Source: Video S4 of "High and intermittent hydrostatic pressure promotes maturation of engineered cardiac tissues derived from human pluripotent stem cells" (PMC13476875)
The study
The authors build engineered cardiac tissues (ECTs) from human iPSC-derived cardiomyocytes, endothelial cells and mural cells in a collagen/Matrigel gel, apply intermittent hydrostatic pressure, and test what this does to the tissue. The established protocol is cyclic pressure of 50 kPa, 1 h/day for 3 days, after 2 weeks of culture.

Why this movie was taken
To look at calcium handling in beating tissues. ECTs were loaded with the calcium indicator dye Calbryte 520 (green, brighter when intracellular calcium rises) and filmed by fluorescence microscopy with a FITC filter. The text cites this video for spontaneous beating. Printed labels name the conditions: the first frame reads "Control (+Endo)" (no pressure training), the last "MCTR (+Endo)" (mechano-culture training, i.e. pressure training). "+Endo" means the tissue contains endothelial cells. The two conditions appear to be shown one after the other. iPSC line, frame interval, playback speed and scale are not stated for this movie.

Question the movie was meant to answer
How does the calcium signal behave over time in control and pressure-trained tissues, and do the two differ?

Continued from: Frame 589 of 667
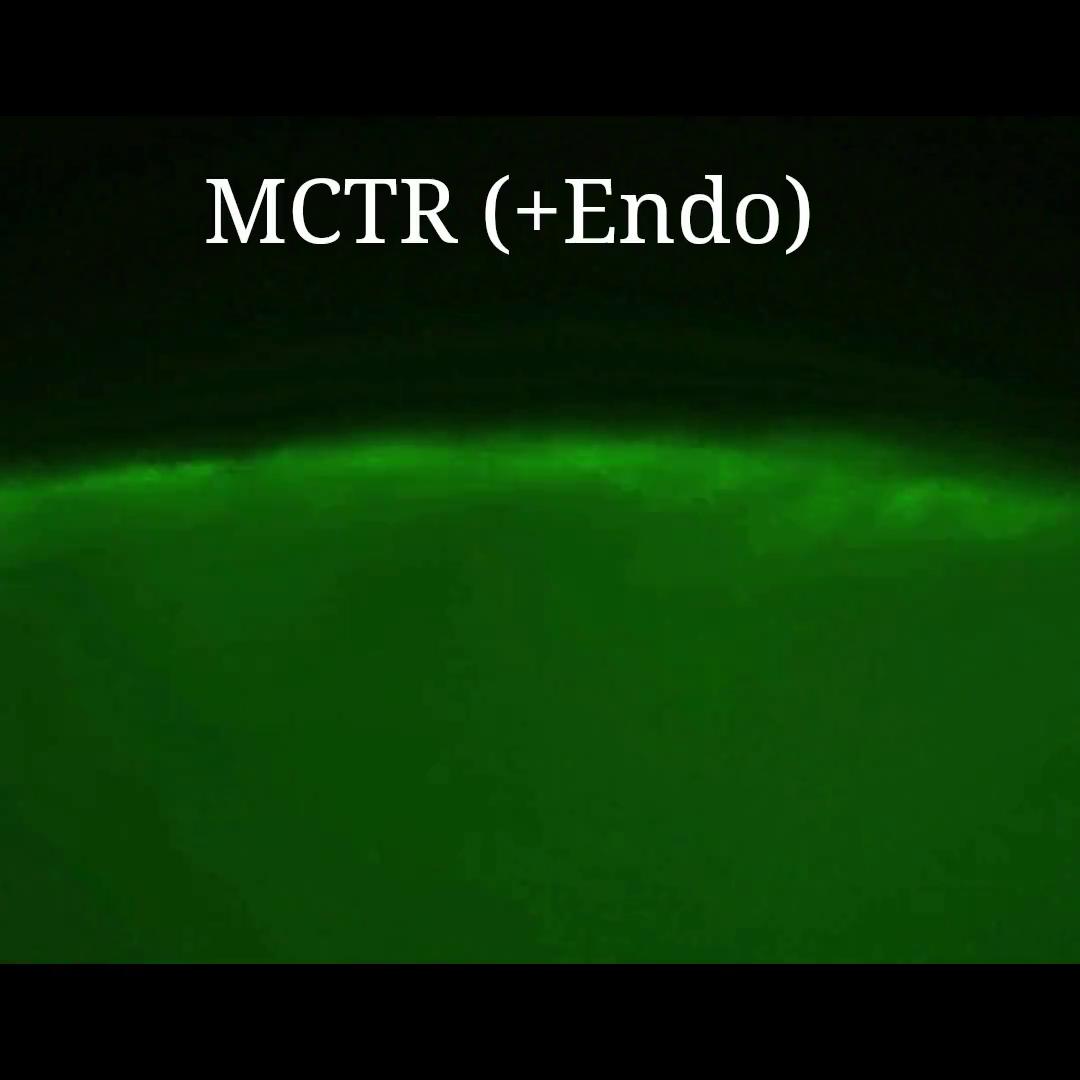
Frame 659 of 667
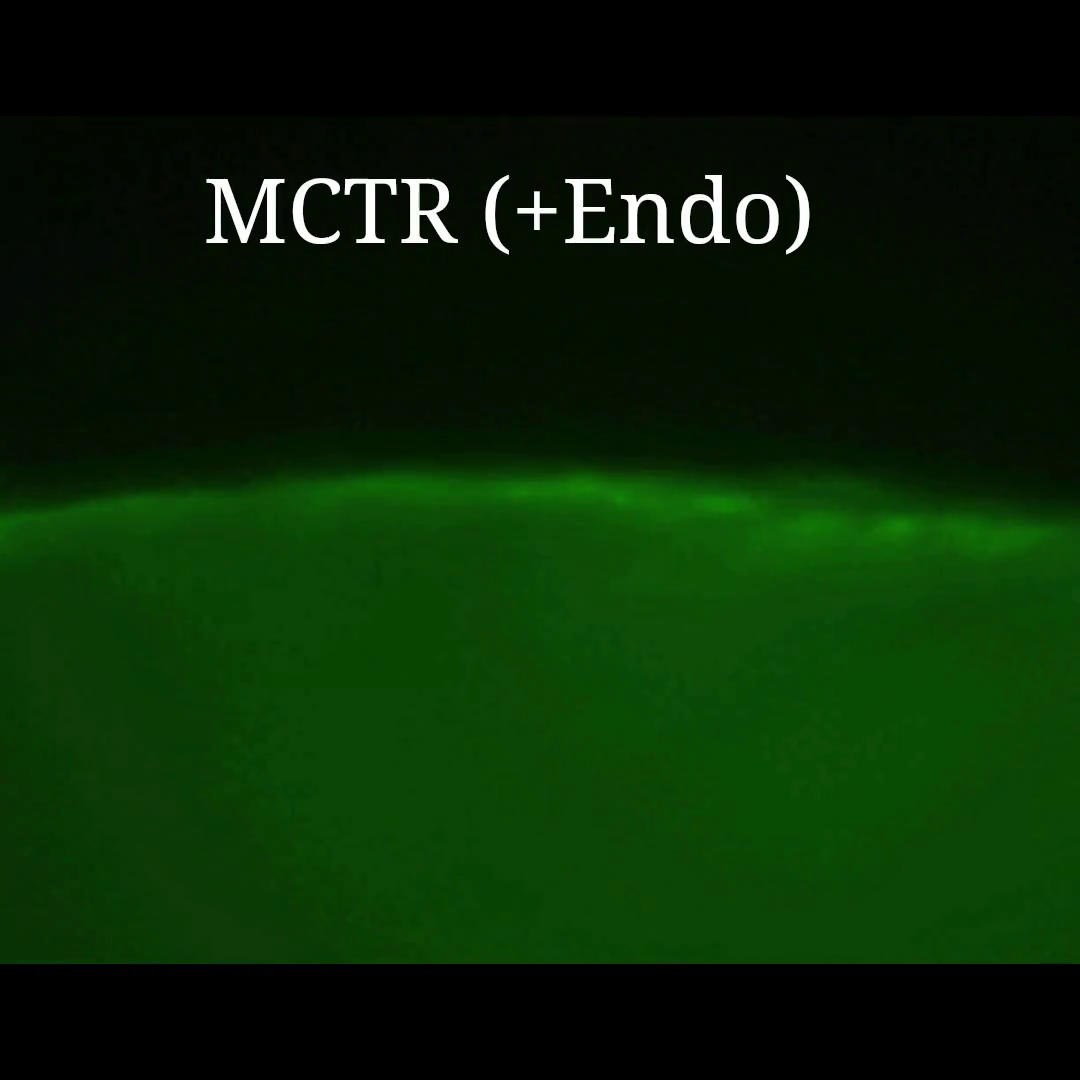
The pressure-trained cardiomyocytes complete two more spontaneous beats and rest in diastole at frame 659. The first rises near frame 607. In the second, Calbryte stays near its floor from 629 to 637, jumps across the whole rim by 640, is highest near 645 and falls nearly to the floor by 655. Rapid ryanodine-receptor release followed by slower clearance by SERCA and the exchanger fits this shape. The two upstrokes are about 32 frames apart, so the rhythm holds to the end of the clip.

The margin is still at rest at 639 although Calbryte is already half up, is farthest out near 645, and is still well out at 651 although Calbryte has lost more than half its rise. Similar displacement thus accompanies much higher calcium during activation (about frame 643) than during relaxation (651), as expected when cross-bridge force lags calcium. Paced slices of human myocardium likewise reach peak force after peak calcium [PMC10884022].

Release plus most clearance takes about 17 frames here. The trained tissue shows a shorter cycle and transient than the control, if playback is equal, but one tissue each cannot establish a training effect.

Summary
Cardiomyocytes in both tissues beat spontaneously. Calbryte reports a steep cytosolic calcium rise, then slower decay. In such cells generally, L-type entry triggers ryanodine-receptor release, and SERCA and the sodium-calcium exchanger then clear the calcium.

The control (frames 1 to about 321) fires eight transients, on average about 41 frames apart; the intervals shorten slightly, from 44 to about 40. The first rises from frame 5–7, plateaus near 13–19 and nears its floor by about 37–41. After the cut, the pressure-trained tissue (323–667) fires eleven, about 31 frames apart.

Neither tissue drops a beat or builds up lasting calcium. Each visible rim responds together, as gap-junction coupling predicts, although a fast wave could be missed. In the trained tissue, margin displacement follows calcium by about two to three frames in most beats and outlasts its fall (frames 338–343 and 644–651), as expected of troponin-triggered contraction. The control margin is hardly pulled inward, but a notch slides a little along it in each beat, farthest as calcium starts to fall (frames 23, 147, 231), so a small contraction lags calcium there too.

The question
The movie answers partly. Both tissues show regular, synchronous transients returning to a stable diastolic floor, shown for the control by frames 1–49 and 259–321, and for the trained tissue by 323–373 and 629–659. They differ in timing: the trained cycle is about 31 frames against 41, roughly a third faster if playback is equal, and its transient stays above half height for about 12 frames against 17. As a share of the cycle this width is the same, about 40% in both. A faster beat, or unequal playback, could therefore account for the shorter transient without a separate change in calcium removal. The trained margin also moves more.

The movie does not show that training causes this. There is one tissue per condition, filmed in a different region, with no stated frame rate. In the study's companion recording of tissues without endothelial cells, the order is reversed: the control beats about every 24 frames and the trained tissue about every 40, less regularly. Pace may simply vary between tissues. Brightness cannot compare calcium amplitude, because loading, thickness and exposure may differ.

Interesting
1. The rim responds more than the interior in both tissues (frames 1 and 51, 323 and 335). Cardiomyocytes may be denser or healthier near the nutrient supply, or dye may penetrate poorly. The pattern is clear, its cause uncertain. Cleared, sectioned tissue stained for troponin and hypoxia, plus confocal calcium imaging, would separate these.

2. The trained margin remains displaced as calcium falls (frames 343, 651). This could reflect slow cross-bridge detachment or passive tissue recoil. I am fairly sure of the lag, which recurs in all eleven beats, not of its source. Simultaneous force and calcium recording, with a myosin inhibitor, would test for active contraction and for motion distorting the Calbryte signal. Blebbistatin would need a control, since it also affects cardiomyocyte electrophysiology [PMC6754438].

3. The trained tissue beats faster than its control here, but slower than its control when endothelial cells are absent. Endothelial cells might change how training affects pacemaking, or single tissues may just differ. Confidence in the frame counts is high, in any cause low. Replicate tissues with and without endothelial cells, filmed at a known rate both unpaced and paced at one rate, with blockers of the pacemaker current and of store release, would distinguish these.

